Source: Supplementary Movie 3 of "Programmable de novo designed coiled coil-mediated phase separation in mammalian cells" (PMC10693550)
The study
The authors build proteins from short designed coiled-coil segments joined by flexible linkers, express them in cultured mammalian cells, and test how the number, strength, order and orientation of the segments affect how the protein is distributed and how it moves.

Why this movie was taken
It belongs to the part on designs made of only one type of polypeptide chain. Living HEK293T cells were transfected with 100 ng of plasmid for Cit-APPAPAPPAP-gs: the yellow fluorescent protein mCitrine fused to ten coiled-coil segments, where A pairs with itself in antiparallel and P in parallel orientation, joined by glycine-serine linkers. Only the yellow channel is shown, so yellow marks where this protein is; no membrane or nuclear marker is shown. Single panel, laser-scanning confocal microscope, one picture every 10 s, cells typically imaged about 48 h after transfection. The white scale bar is 10 µm. The red arrow was added by the authors. No clock is printed.

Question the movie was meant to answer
How do the bodies containing the yellow protein behave over time, in shape, size, number, position and contact with one another?

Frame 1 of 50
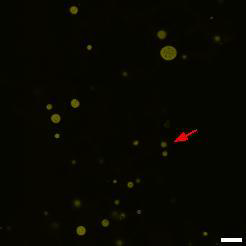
These HEK293T cells are making a single chain, mCitrine followed by ten coiled-coil segments that each pair only with their own kind, A with A antiparallel and P with P parallel. Because each chain carries many such "stickers" on flexible glycine-serine linkers, it can bind several neighbours at once. In coarse-grained models, coiled-coil segments joined by non-sticky linkers are enough to draw protein out of solution into a dense phase (PMC10312653). If the bonds swap quickly, that phase should flow and fuse like a liquid; if they last, it should set as a gel or solid aggregate.

At the start the protein is already concentrated in about thirty separate bodies. No mCitrine signal between them stands out enough to outline a cell, so any dissolved protein is far more dilute than the bodies. Most sharply focused bodies are nearly circular, from roughly 1–2 µm to about 4 µm across, as expected if surface tension rounds them, though roundness alone does not prove fluidity. The largest is slightly oval, about 7.7 by 6.8 µm. The fainter, blurred ones probably lie above or below the optical section. Cell outlines are unmarked, so which bodies share a cytoplasm is unknown. The arrow marks two bodies of about 2–2.5 µm, close but still separate; whether they meet, merge and round up will test how readily the bonds rearrange.

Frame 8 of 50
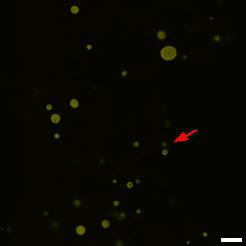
Over about 70 s the dense phase holds steady while individual bodies shift slightly within their cells. The largest bodies keep their size and outline and hardly move, so there is no sign of growth, dissolution or fusion among them.

The arrowed pair is still two separate bodies. The upper one fades, most steeply around 40–50 s, while the lower sharpens and its outline widens from about 2.2 to 2.6 µm. The upper has probably drifted out of the optical section while the lower moved toward its widest plane, because another small body with no close partner sharpens and widens just as much. Passage of protein from one to the other is less likely but not excluded. Elsewhere, one small body dims from view and another brightens, which also fits movement in depth. Slow jostling by the crowded cytoplasm or by cell movement could cause this.

The lower arrowed body and several other small ones show a bright rim and dimmer centre. Their cores may hold less mCitrine protein, but an optical effect in such small spheres cannot be excluded. The larger bodies have no single dim core, although one about 4 µm across contains small dark spots, possibly trapped pockets of dilute cytoplasm. Fluidity remains untested.

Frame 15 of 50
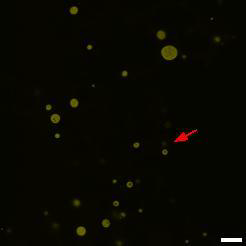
The dense phase still neither coarsens nor dissolves: over another 70 s the large bodies keep their size and outline, and no two bodies clearly make contact. The largest body stays slightly oval and a little under 4 µm from its neighbour, so nothing is visibly drawing them together. Net movement of the bodies that can be followed is about half a micrometre or less, in small and mid-sized bodies alike, as expected for particles jostled in a crowded cytoplasm.

Most brightness changes again look like movement in depth. A faint, blurred spot sharpens gradually into a small point, so it is more likely an existing body entering the optical section than a new one nucleating. The upper arrowed body remains as a faint, flickering patch while its partner keeps its width, which weakens any case for fusion.

One small body gains a bright rim and dim centre as it sharpens, so this appearance depends on focus; a protein-poor core remains possible.

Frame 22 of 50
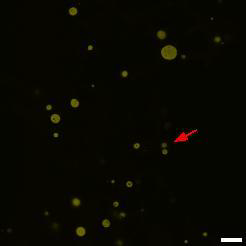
The upper arrowed body is back in the optical section, which supports the earlier reading that it had moved in depth and had neither dissolved nor fused. It brightens over roughly the last 30 s and now lies closer to its partner: their centres are about 3 µm apart, down from about 4 µm, leaving a gap of under 1 µm. Their outlines are still separate, and some depth offset may remain, so this is an approach and not yet contact. Chance jostling in the cytoplasm is probably enough to bring them together; nothing here requires attraction.

As the pair shifts, the lower body's dim centre blurs and then returns, while a small body nearby gains one, again suggesting that focus contributes to the ring appearance. Elsewhere one small body fades and a larger blurred one sharpens, probably by moving in depth. The large bodies keep their size, shape and spacing, the largest still slightly oval, so the dense phase as a whole remains stable.

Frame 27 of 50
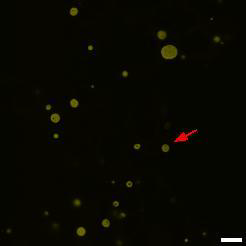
The arrowed bodies fuse, giving the first direct evidence that this dense phase flows. Over about 20 s they close their gap and join at a neck. Ten seconds later they form a single oval, about 4.2 by 3.1 µm, which is nearly round after another 10 s and stays round. The product, about 3.5 µm across, lies midway between its two parents of roughly 2.6 µm. That is close to the 3.3 µm expected if their volumes add, and with the oval intermediate it argues against one body merely slipping out of focus.

Surface tension probably drives the rounding, since one sphere exposes less surface than two. For the chains to flow past one another, A–A and P–P pairings probably release and re-form with new partners within these 10–20 s, although the movie does not report individual bonds. In simulations of sticker-and-spacer chains, mixing entropy also drives merging, and long-lived bonds block it (PMC11788481). Relaxation over about 10–20 s at this size suggests a fluid far more viscous than water.

The largest body and its neighbour remain apart, so the lack of earlier fusions probably reflects rare contact.

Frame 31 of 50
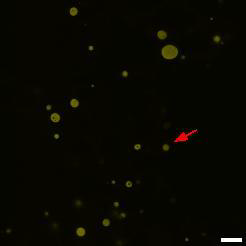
The fused body stays single and round for another 40 s, so the merger has held, with no sign of the parents separating again. It dims and its visible outline shrinks step by step, from about 3.6 to 2.9 µm. It has probably drifted in depth so that the section cuts it away from its widest point. Protein loss is less likely: over the same 40 s a blurred body lower in the field fades to about half its brightness, a mid-sized one near it narrows, and a ring-like one fills in, while the largest bodies keep their brightness. Such scattered, simultaneous changes fit a shift of cell height or focus, though separate movements cannot be excluded.

Two other ring-like bodies keep their dim centres, so a protein-poor core remains possible in them.

The largest body keeps its area but becomes slightly more oval, reaching about 7.8–8.0 by 6.7–6.8 µm. A free droplet this fluid should probably become rounder, so neighbouring structures in the cell may be squeezing it. It and its neighbour still do not touch, and no further fusion is visible.

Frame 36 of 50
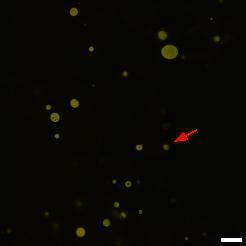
The dense phase holds its arrangement for another 50 s, with no new contact or fusion. The fused body remains single and round; it is dim and slightly blurred, which still fits a position partly out of the section. The gap between the largest body and its neighbour narrows from about 3.5 to 3 µm, a small approach that leaves them clearly apart.

Jostling continues to set the pace of encounters. The ring-like body beside the fused one drifts about 0.8 µm, mostly toward it, yet almost 13 µm still separates their centres, so this need not be attraction. A small body below them fades and brightens repeatedly, as expected if it bobs in depth, so it is probably not forming and dissolving.

Two ring-like bodies keep their dim centres throughout, one of them while it moves, which makes a protein-poor core somewhat more plausible. The body about 4 µm across still contains its small dark spots, so these are lasting features, possibly trapped pockets of dilute cytoplasm. The largest body stays oval, again suggesting something in the cell holds that shape against surface tension.

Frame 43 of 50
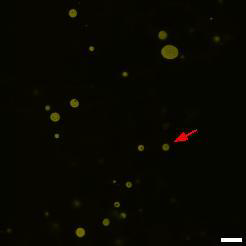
The fused body comes back into focus as a single, round droplet, which supports the earlier reading that it had dimmed by drifting in depth and had not lost protein. It brightens early in these 70 s and recovers most of its outline, from about 2.6 to 3.2 µm across, close to the size expected from adding its two parents' volumes. The merger has therefore lasted nearly three minutes.

No other bodies clearly touch or fuse, so contact still limits coarsening. The ring-like body creeps another 0.9 µm or so toward the fused one, but their centres remain nearly 12 µm apart. This slow, repeated drift in one direction could reflect movement of the surrounding cytoplasm or cell.

A second body of nearly 4 µm, almost uniform until now, gains a dark spot just inside its edge over about 60 s. It may be a pocket of dilute cytoplasm, either newly trapped or turning into the section. A small body further down develops a clear dim centre over about 30 s while another ring becomes less distinct, so these centres still vary with position or focus. Another small body fades over the last 30 s or so; leaving the section is likelier than dissolving, but a single plane cannot settle it. The largest body becomes a little more oval, about 8.2 by 6.7 µm.

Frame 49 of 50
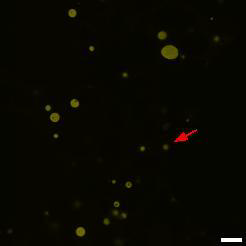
The droplets keep jostling in depth without another visible merger, so the arrowed fusion remains the only clear one in about eight minutes. The fused body dims and its visible outline shrinks from about 3.2 to 2.4 µm, mostly in the last 20 s. It did this before and recovered, so it is probably leaving the section again and not losing protein. In the cluster lower in the field, a mid-sized droplet also narrows and fades while a blurred one near it sharpens. A slight shift in the cytoplasm, cell height or focus could do both, and would barely alter the large droplets, which keep their size. A small point also appears near the fused body in the last 30–40 s, more likely entering the section than newly formed.

The ring-like body moves another 0.8 µm or so toward the fused one, leaving about 11 µm between centres, and loses its dim centre as it blurs. That does not exclude a protein-poor core, since a section missing the core would look filled; two other rings remain, and so does the dark spot inside the body of nearly 4 µm.

The largest droplet stays oval, at most about 8.3 by 6.5 µm, and over 3 µm from its neighbour. The protein phase can flow, but rare contact probably keeps the droplets separate.

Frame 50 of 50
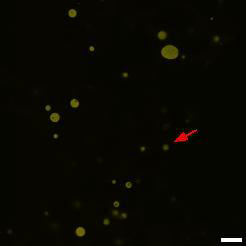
The protein phase does not visibly change in this last 10 s. The fused droplet stays single, dim and slightly blurred, about four minutes after merging. The body approaching it dims a little, still about 11 µm away, and the small point that had recently come into view near the fused droplet weakens. These changes are within the usual flicker of small bodies near the edge of the section, so they are not evidence of dissolving.

Over about eight minutes, one clear fusion that rounded within tens of seconds shows that at least these droplets are liquid-like, so their coiled-coil pairings probably release and re-form quickly. Most others never visibly touched, so their fluidity is inferred. The largest ends more oval than it began, perhaps squeezed by its surroundings, though slower internal flow is possible. The one ring-like body that kept a dim centre throughout, and the dark spots inside two larger bodies, leave protein-poor pockets unresolved.

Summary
HEK293T cells concentrate this chain into dense bodies because its ten self-pairing coiled-coil segments probably let each molecule bind several others at once. About thirty bodies, roughly 1–8 µm across, already exist at 0 s, so the movie does not show how they form. From 0 to about 210 s they jostle by a micrometre or so, and many small ones fade or sharpen, probably by moving through the optical section. The upper arrowed body fades in this way and returns by 210 s, close to its partner. Between about 210 and 260 s the two meet, join at a neck, become one oval and round up within roughly 20 s. The protein can therefore flow, probably because pairings rearrange on that time scale, with surface tension probably driving the rounding. The product stays single until 490 s, dimming and partly recovering as its depth changes. No other fusion, and no clear splitting or dissolution, is visible.

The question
The movie answers partly. Most bodies stay round, keep their size and shift only slightly (frames 1, 15, 31, 43 and 50). Contact is rare: the arrowed pair approaches by frame 22, fuses by frame 27 and remains one round body through frame 50. The two parents of about 2.6 µm give a product of about 3.5 µm, close to the 3.3 µm expected if volumes add. This neck-to-oval-to-round sequence is clear evidence of liquid-like behaviour, but it is one event. Whether the other bodies are equally fluid is untested, since no other pair clearly touches. Their number falls by one through fusion; other apparent changes in number or size cannot be separated from movement in depth with one plane. Unmarked cell borders also hide which bodies could ever meet.

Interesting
The largest body becomes more oval after about 210 s, from about 7.6 by 6.8 µm to 8.2 by 6.6 µm, at nearly constant area. A relaxing droplet should do the opposite, so the cell may be squeezing it, perhaps against the nucleus or cortex. The trend is small; confidence is moderate. Three-dimensional imaging with membrane, nuclear and cytoskeletal markers, plus actin or microtubule disruption, would test this.

One small body keeps a bright rim and dim centre throughout, though other rings come and go with focus. Two bodies of about 4 µm also show dark spots: one from the first minute onward, the other from about 350–420 s to the end. They could be protein-poor pockets, but optics may explain the small rings; confidence is low for the rings and moderate for the spots. Fine z-stacks, a second fluorescent tag and electron microscopy would decide.

One body creeps about 4 µm, and in the last 190 s almost straight toward the nearly stationary fused droplet, closing from about 13.5 to 11 µm. Local cytoplasmic flow or motor-driven transport is possible; attraction is unlikely at over 10 µm. I am confident of the drift, not its cause. Tracking it alongside inert particles, with and without microtubule drugs, would help.

